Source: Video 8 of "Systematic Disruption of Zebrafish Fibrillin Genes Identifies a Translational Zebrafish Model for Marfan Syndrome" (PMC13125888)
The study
The authors use CRISPR/Cas9 to disrupt the three zebrafish fibrillin genes, which encode extracellular matrix proteins, and examine the heart and blood vessels of embryos and adults as a possible model of Marfan syndrome.

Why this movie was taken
It is part of a test of vascular integrity. A 500 kDa FITC-dextran (green) was injected intravenously at 30 hours postfertilization, and the caudal (tail) vasculature was imaged at 1, 4 and 20 hours postinjection. This movie is a single fluorescence view of a live fbn3-/- embryo at 20 hours postinjection; a separate movie shows a wild-type embryo at the same time. The embryo carries Tg(globin:GFP), which labels erythrocytes green, so dye and erythrocytes share one colour. The frame interval is not given, and no clock or scale bar is visible in the frames supplied. The file carries no label; the movie number, and therefore genotype and time, is inferred from file order and is not fully certain.

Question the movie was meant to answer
Where is the injected dextran in and around the tail vessels at this time after injection?

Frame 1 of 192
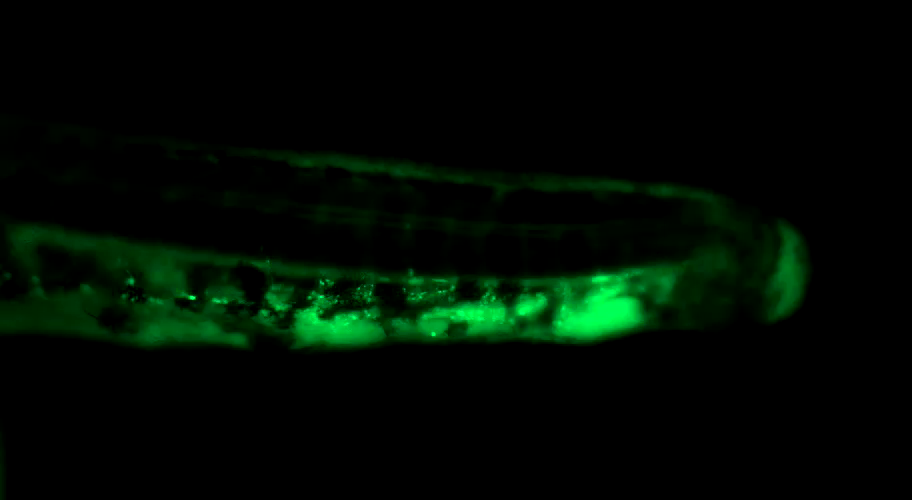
The caudal circulation of a zebrafish embryo, about two days old, normally runs as a loop: the caudal artery carries blood tailward beneath the notochord, and blood returns through the ventral caudal vein plexus, while intersegmental vessels climb between the somites to a dorsal longitudinal vessel. Endothelium and its surrounding matrix, to which fibrillins contribute, hold this network together. A 500 kDa dextran should stay largely in plasma, so the experiment asks whether losing fbn3 lets it escape. In other studies, scavenger endothelial cells and macrophages of the plexus also clear circulating macromolecules.

Twenty hours after injection, if the inferred label is right, signal is concentrated in the ventral plexus region, whereas intersegmental and dorsal vessels are only faint. The plexus holds large, smooth-edged bright masses, strongest near the tail end, which could be pooled erythrocytes, retained dextran or both, since GFP and FITC share a channel. The fine puncta between the artery and ventral vein probably mark dextran taken up by cells. The somites and notochord stay dark, arguing against massive spread into them, but the diffuse haze around the plexus and the glow at the tail tip could be leakage, out-of-focus light or autofluorescence. One frame cannot show whether blood is flowing.

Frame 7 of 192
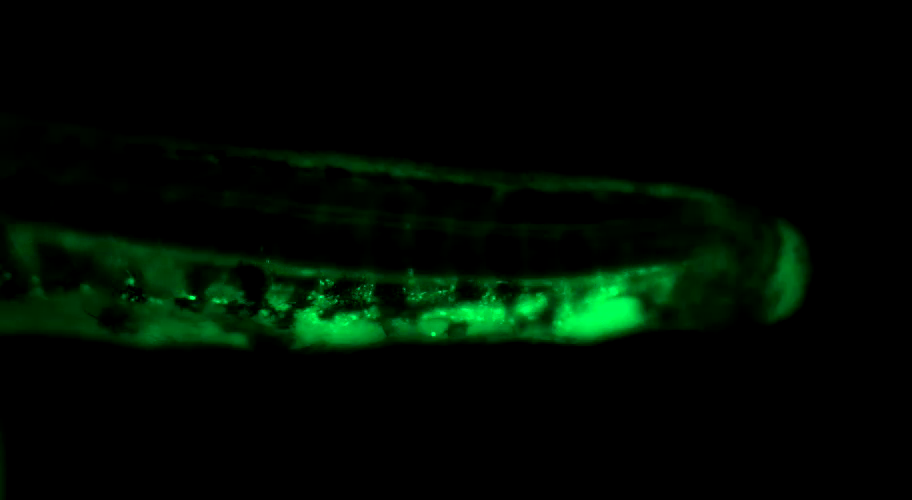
Blood is circulating in both directions, which answers the question the first frame left open. A bright, elongated body in the artery advances tailward, slowing gradually, and several smaller bodies farther along the artery do the same while the vessel around them stays dim. They are probably erythrocytes or small clusters, their GFP standing out against fainter dextran-bearing plasma. Without a frame interval the speed cannot be judged.

The ventral plexus contains moving blood as well as a fixed store. Small bright bodies drift toward the trunk along the upper edge of the large masses, more slowly than the arterial cells, so at least one venous channel is open. The rounded patches just below the artery on the trunk side brighten as such bodies arrive. The outlines of the masses, their ventral parts and the fine puncta hold their positions. The fixed puncta support dextran held in cells or stuck to tissue, and the fixed ventral signal could be pooled blood, retained dye or dye outside the vessel. The somites gain no signal, so no new leak is visible.

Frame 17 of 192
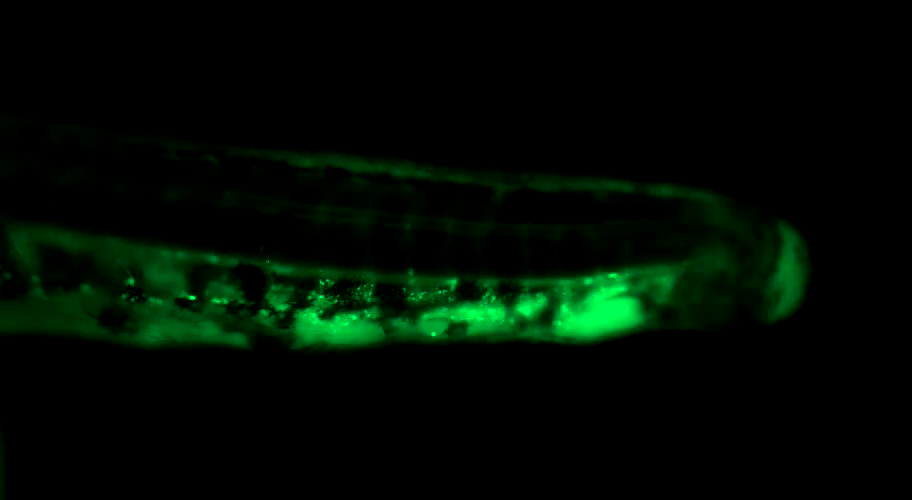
Arterial flow continues as a sparse procession of cells and now shows a surge. After the first bright body moves on tailward, several more enter the artery from the trunk side and follow the same path, while others travel along the distal artery above the brightest plexus mass. These are probably single erythrocytes or small clusters. Bodies along the whole artery slow early in the interval, then speed up together by about threefold around its middle and slow again. That would fit a cardiac pulse reaching the tail, although one surge cannot establish a rhythm.

The artery keeps a faint, continuous signal between the cells, suggesting that some dextran remains in plasma, although blur from nearby tissue could contribute. The returning cells keep moving trunkward along the upper edge of the plexus masses, while the ventral parts of those masses and the puncta stay in place, supporting an immobile store beside an open channel. The somites remain dark, with no visible sign of fresh leakage.

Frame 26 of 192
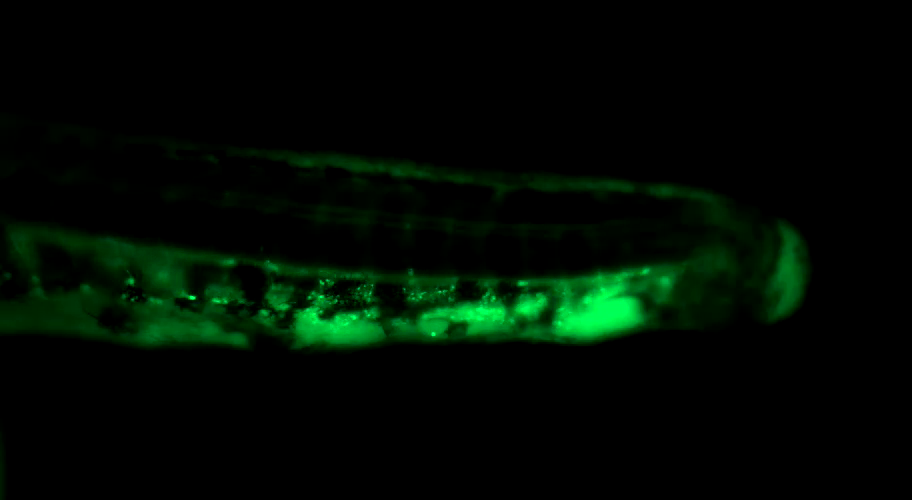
Red cells are now reaching the end of the caudal artery, where blood turns toward the veins. Two bright bodies, probably erythrocytes or small clusters, run tailward one behind the other above the brightest plexus mass. The leader reaches the end of the visible artery, and a spot that then brightens just ventral to it is probably this cell starting its turn. Other bodies are already moving the opposite way just below, along the upper limb of the brightest mass, so the bend opens into a venous channel there. A third cell trails the pair, fading and reappearing farther on, probably as it passes behind overlying pigment.

The pair advances by steps that shorten gently, as expected while a cardiac surge dies away, although no new surge arrives to test this.

The large core of the brightest mass keeps its shape while cells pass above it, so it is not visibly exchanging contents with this stream, though it is bright enough to hide some movement. The puncta also stay fixed and the somites remain dark.

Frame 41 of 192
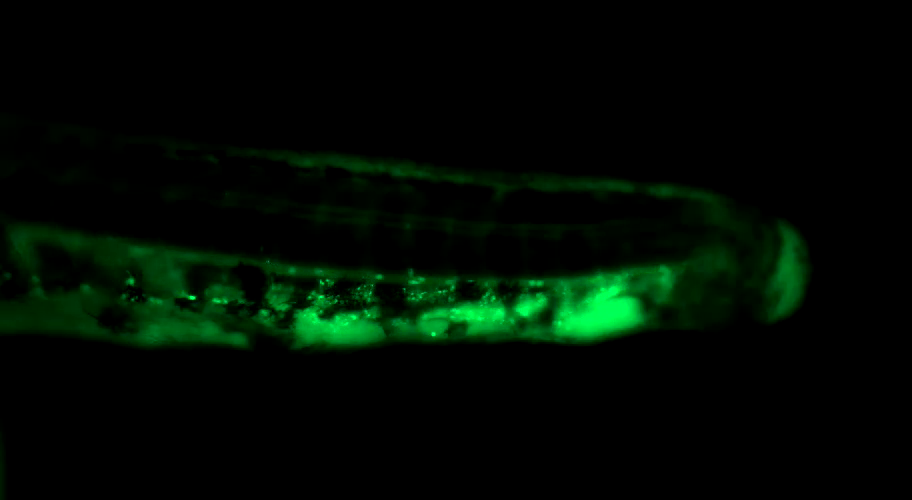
Arterial cells now round the tail bend and enter a vein, so the circuit is closed. After the leading cell of the earlier pair reaches the end of the artery, a bright body appears below it and moves trunkward along the upper limb of the brightest plexus mass, probably the same cell. The trailing cell runs above that mass, fast at first and slowing as it nears the bend, where it loses its outline and its signal curves ventrally as it starts to turn.

More cells fill the artery behind it, including a close doublet. Upstream cells are stretched into streaks early in the interval, then become compact and slower, when the doublet also takes only a short step. Slowing at the bend could explain the leader alone, but cells well upstream slow at the same time, which better fits a fading cardiac pulse.

The ventral core of the brightest mass, the ventral parts of the other masses and the puncta remain in place and the somites stay dark, so this traffic brings no visible clearance or new leakage.

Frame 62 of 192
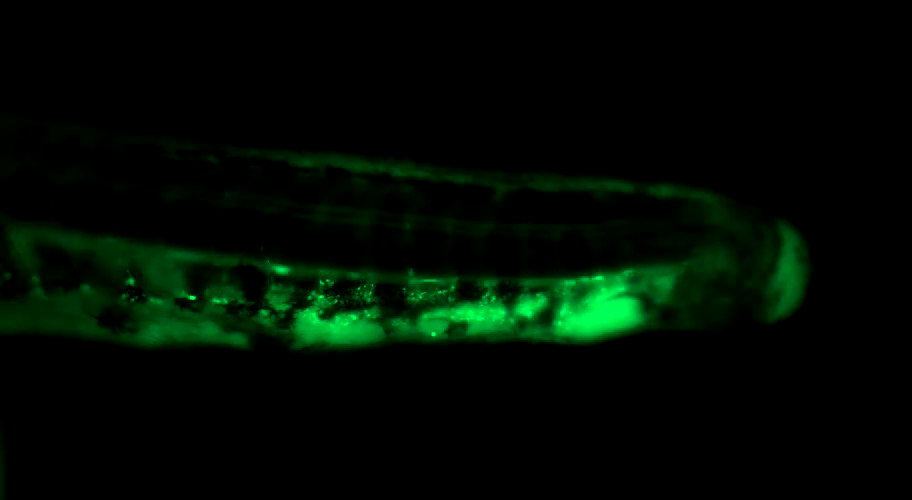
The arterial stream now shows a clearer slow-then-fast cycle, strengthening the case for cardiac pulses. A bright body, probably an erythrocyte or small cluster, enters from the trunk side and creeps tailward, slowest just after the middle of the interval. It then accelerates sharply near the end. Cells farther along share this timing: they form a row of compact bodies above the brightest plexus mass during the slow phase, while stretched streaks appear in the artery early and late, when flow is fast. Slowing in step along the vessel points to a changing driving pressure rather than a local obstruction, though the beat rate cannot be read without a frame interval.

Cells keep returning trunkward along the upper edge of the plexus masses, but the ventral parts of the masses and the puncta stay put despite these surges, so neither arterial nor venous flow visibly flushes this store. The fixed dark, branched patches around the puncta are probably melanophores screening the signal, so they need not mark dextran-free tissue. No new leakage appears.

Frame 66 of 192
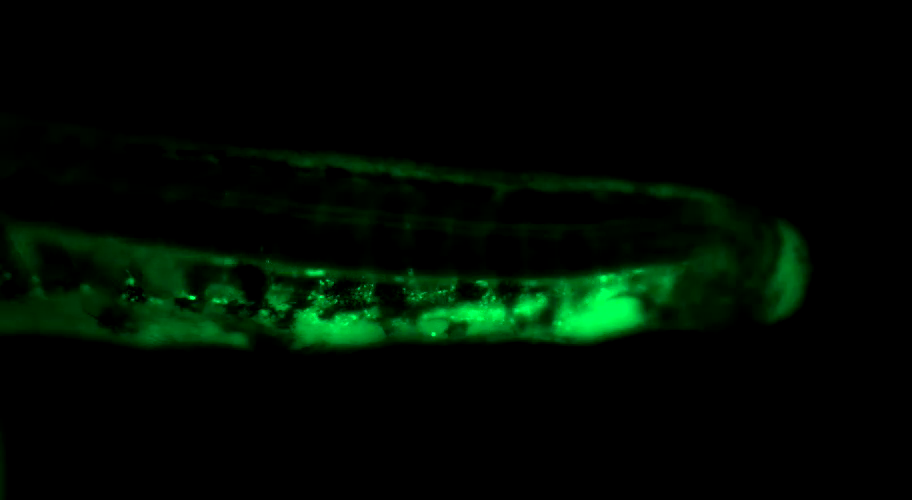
Blood in the caudal artery keeps flowing tailward, easing off after the surge that closed the last interval. The bright body followed earlier, probably an erythrocyte or small cluster, passes the bright puncta in steps that shorten only slightly and keeps its compact, elongated outline. A dimmer, blurrier body upstream follows at a roughly constant distance, probably another cell slightly out of focus. Bodies that hold their spacing are most simply explained as riding one shared stream. The interval is too short to include a full cycle, but the gentle slowing fits the falling phase of a cardiac pulse.

The rounded patch just below the artery, on the trunk side, becomes fuller as a bright body enters it from the tailward side and moves on trunkward, apart from the cell in the artery above. It is probably an erythrocyte returning in a venous channel. The ventral parts of the large plexus masses and the puncta stay fixed, and the somites show no new signal.

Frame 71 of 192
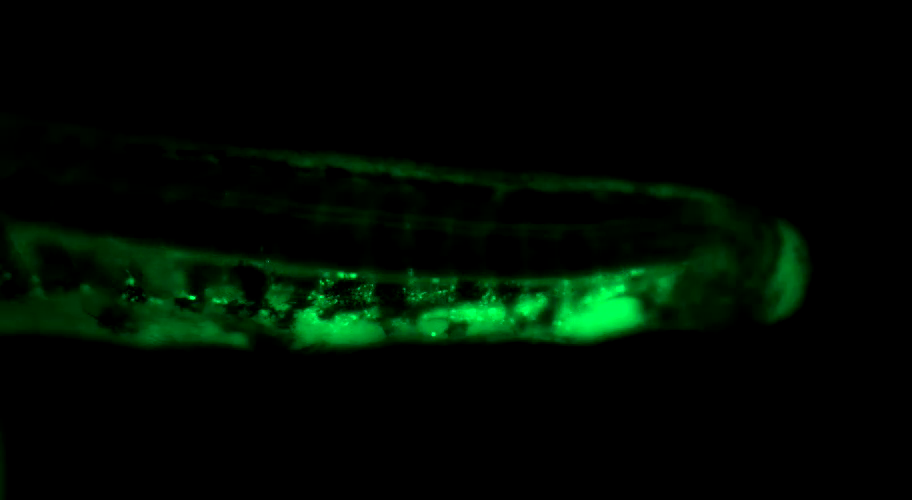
The compact body followed in the artery now resolves into at least two lobes, so it is probably a pair of erythrocytes travelling close together rather than one stretched cell. The lobes separate slightly as the pair moves tailward, perhaps because the cells ride different streamlines or turn as they flow. The movement remains modest, with the last step among the shortest. A dim body close behind keeps a roughly similar distance, and another well ahead advances at a comparable pace. This shared, slow movement and the compact outlines fit a low-flow part of the pulse suggested earlier, but no clear surge occurs to test it.

The rounded trunk-side patch loses its fuller appearance as the returning body in it moves on toward the trunk. Near the bend, other cells curve out of the artery and run back along the upper limb of the brightest mass. The ventral parts of the large plexus masses and the fine puncta remain fixed, and the somites stay dark, so there is no visible new leakage.

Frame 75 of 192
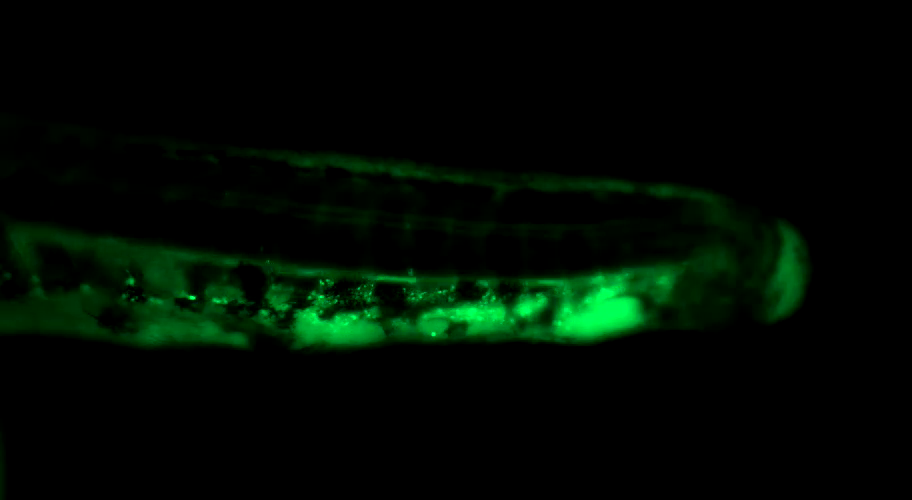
The surge missing from the last interval now arrives, and cells along the artery speed up together, as expected when a heartbeat drives the column of blood tailward. The erythrocyte pair moves slowly at first with both lobes distinct, then takes progressively longer steps, and its lobes merge into a streak. The streak is motion blur during each exposure, so it shows speed rather than the cells fusing or stretching. The dimmer body behind also lengthens its steps and smears, and a cell farther along, just before the brightest plexus mass, is drawn into a line at the end. Acceleration at separate points at about the same time argues against a local constriction and supports cardiac pulsing, though the beat rate remains unknown.

Near the end of the artery, other cells turn at the bend and pass into the return channel. The ventral parts of the plexus masses and the puncta do not shift with the surge, so they remain uncoupled from this circuit, and no new signal enters the somites.

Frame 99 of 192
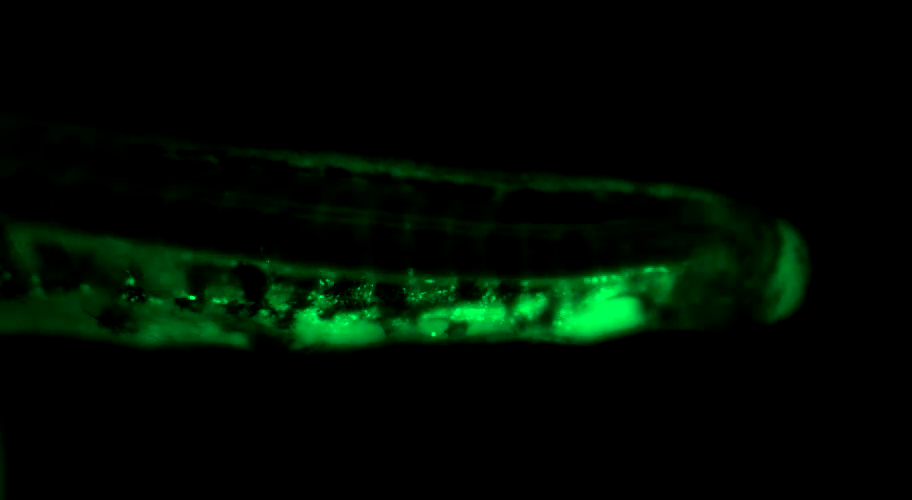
Arterial flow now runs through about one full pulse, the clearest evidence yet that the heart still drives blood to the tail end. Erythrocytes begin as motion-blurred streaks, condense into separate compact bodies as flow slows, smear again in a second surge, then finish as a row of distinct spots above the brightest plexus mass. The two fast phases lie about 15 frames apart, though the rate in beats per minute remains unknown without a frame interval.

A close-packed group that was just upstream of this mass in the slow phase probably forms the final row: its spacing is similar and the surge lies between, though individual cells are hard to follow through the blur. No reversal is apparent between beats: cells slow to about a third of their peak speed but never stop.

Cells leaving the bend continue trunkward along the upper limb of the brightest mass. The ventral parts of the large masses and the puncta hold position through both surges, and the somites gain no signal that would suggest new leakage.

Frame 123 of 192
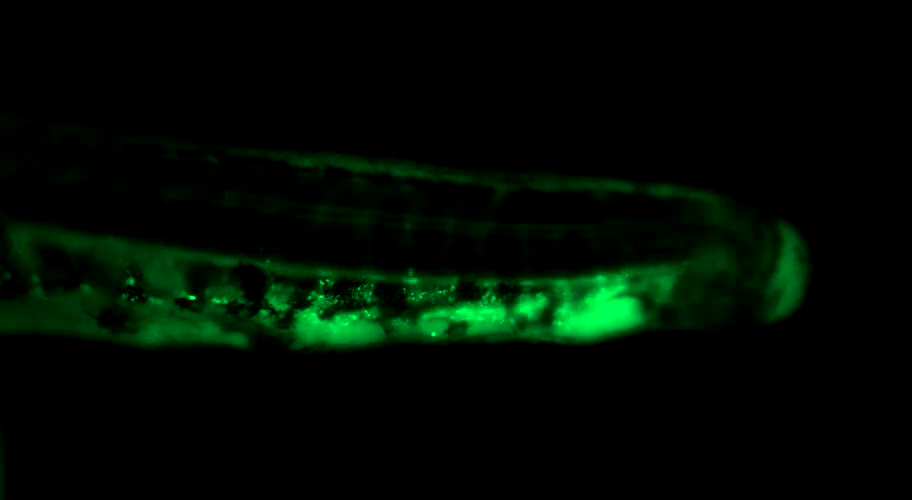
A second pulse cycle passes through the caudal artery, and cells can now be followed from it into the vein. The bright pair ahead of the erythrocyte row reaches the bend, turns ventrally with its signal bent round the curve, and comes back trunkward along the upper limb of the brightest plexus mass. That limb is therefore part of an open return channel, although the large core below it shows no movement.

The row in the artery first advances as distinct spots. Flow then quickens and cells near the end smear into lines. Next comes a slow phase, with compact bodies upstream taking shorter steps, before the next surge stretches them into streaks. The two fast phases are again about 15 frames apart.

By the end, few compact cells remain visible in the distal artery. Fast flow blurring them or a gap in the sparse supply could explain this, so it need not mean reduced perfusion. Cells do not back up at the bend, as expected with an open outlet. The puncta stay fixed and the somites dark, with no visible new leakage.

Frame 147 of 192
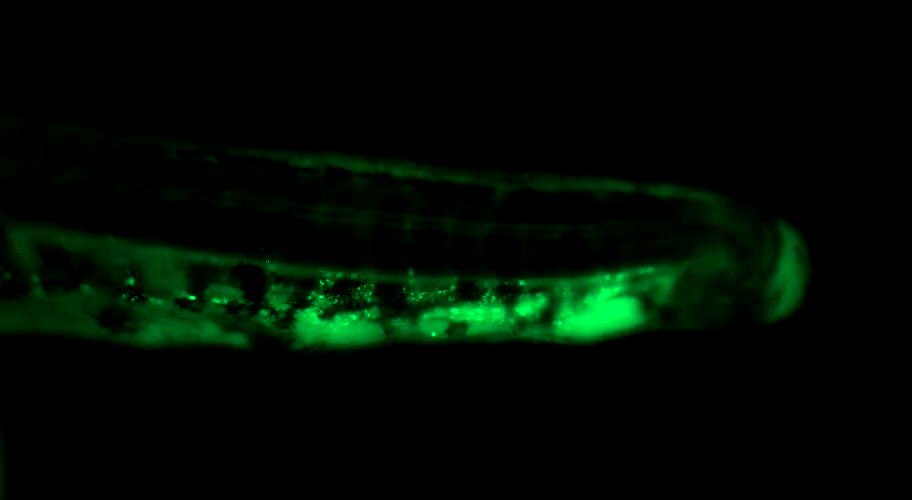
Blood returning through the plexus can be followed over a long stretch, showing that the patches it crosses belong to one route. Rounded bright bodies brighten the small mass just trunkward of the brightest one, reappear at the tailward end of the next mass and move along it. Farther trunkward, another body glides along the upper edge of the large trunkward mass and then probably climbs into the rounded patches nearer the artery. Dark, probably pigmented gaps hide cells between patches, so some identities are inferred, but the bodies line up along a single path from the bend toward the trunk. They are probably erythrocytes. They move more slowly than cells in the artery, as expected in a wider or branching venous bed.

The artery completes another cycle: streaks resolve into separate cells, smear again, then end as a compact row near the bend. Fast phases again fall about 15 frames apart, supporting a regular heartbeat. The signal ventral to the return path and the fine puncta remain fixed, still favouring dextran outside the stream, and the somites gain no signal.

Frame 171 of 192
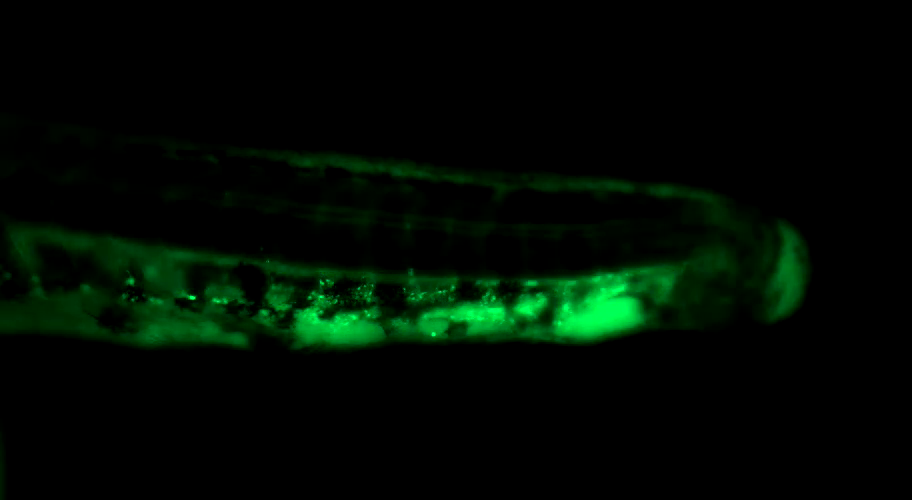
Venous return pulses with the heartbeat, strengthening the link between arterial inflow and the plexus outlet. During each of two arterial surges, about 15 frames apart, cells leaving the bend along the upper limb of the brightest mass speed up roughly threefold and then slow again. Their surge comes only a frame or two after the arterial one, so the pulse crosses the bend with little delay. The middle masses also brighten and dim, but at irregular times set by when individual cells happen to pass, not once per beat.

Between surges, a bright erythrocyte or small cluster above the brightest mass takes shortening steps toward the bend and turns into the return channel. A new row of bodies is emerging upstream by the end.

The core of the brightest mass still shows no internal flow. The puncta remain fixed despite pulsing on both sides of the circuit, favouring dextran held by cells or tissue, and the somites stay dark.

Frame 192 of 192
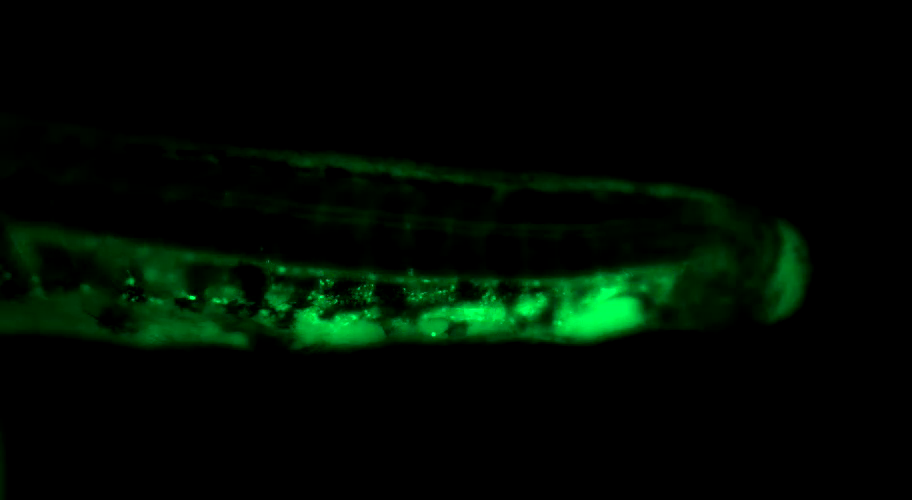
A bright erythrocyte, or small cluster, returns through the trunkward part of the venous channel, where the route rises closer to the artery. It appears in the patch just tailward of a dark, probably pigmented area, then in the rounded patch on its trunk side, and later farther trunkward still. Its absences coincide with dark patches, and its positions fall on one smooth track, so it is probably one cell passing behind pigment, moving somewhat faster as it nears the trunk. These patches lie in line with the plexus channel followed earlier, so they are probably its continuation rather than a second route.

The artery completes another pulse: compact bodies near the bend smear as flow quickens, then a spaced row forms upstream as it slows. The core of the brightest mass, the other signal ventral to the return stream and the puncta remain fixed, and no fresh signal enters the somites. Signal thus stays concentrated in and below the plexus, with no progressive leak visible. The shared channel still cannot separate retained dextran from erythrocytes, nor can this embryo alone establish an fbn3 effect.

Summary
The tail circuit is open throughout. Sparse erythrocytes or small clusters run tailward in the caudal artery, turn at its end and come back trunkward in the plexus (frames 1–192; the turn is clearest at frames 98–110). The return stream follows one visible path: along the upper limb of the brightest mass, through the middle masses, along the upper edge of the large trunkward mass, then up into patches nearer the artery. Dark, probably pigmented gaps interrupt it.

Arterial cells quicken about two- to threefold about every 15 frames, in some twelve surges, without reversing. This fits cardiac pulses, but with no frame interval the heart rate is unknown. Returning cells move at less than half the arterial speed and, near the bend, pulse at the same rhythm a frame or two later. Ventral to this stream, large bright masses stay fixed and keep nearly constant brightness. Fine puncta between artery and vein also stay fixed, and the somites stay dark.

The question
The movie answers this partly. Signal is concentrated in and below the venous plexus, with little in the somites, intersegmental vessels or dorsal vessel. Much of it does not circulate: the fixed masses lie ventral to the moving stream and are more than three times brighter than the artery. That suits dextran that had leaked earlier and collected below the vein, where the authors report extravascular dye in fbn3 mutants, but stagnant venous blood or trapped erythrocytes are not excluded. In the movie inferred to be wild type at the same time, no region stands out from the artery in this way. That is one embryo each, and genotype and time are inferred from file order. No new leakage is visible here. Faint arterial signal between erythrocytes may be circulating dextran; the moving bodies are probably erythrocytes.

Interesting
1. The core of the brightest mass holds its shape while erythrocytes stream through its upper limb (frames 1–192). It could be extravasated dextran, a haemorrhage or a stagnant venous pocket. Its centre is saturated, so slow movement could be hidden. Far-red dextran with separate erythrocyte and endothelial reporters would locate it, and photobleaching would test exchange.

2. The puncta between artery and vein withstand every pulse (frames 1–192), and similar puncta appear in the inferred wild type, so they are probably not specific to fbn3 loss. Macrophages and scavenger endothelial cells dominate nanoparticle clearance in the embryonic caudal vein (PMC9665412), so uptake of dextran is plausible; tissue binding or autofluorescence remains possible. I am moderately confident in uptake. Separately coloured dextran in stab2 and mpeg1 reporter embryos, with uninjected controls, would test it.

3. Venous cells near the bend speed up almost with the artery (about a tenth of a cycle later), so pulses cross the tail bend with little delay. Farther trunkward the rhythm is weaker, perhaps through damping or because fewer cells can be tracked there. Whether fibrillin loss changes vessel compliance is a guess. Timed, high-speed imaging of wild-type and fbn3 mutant siblings could measure pulse delay, damping and vessel diameter.

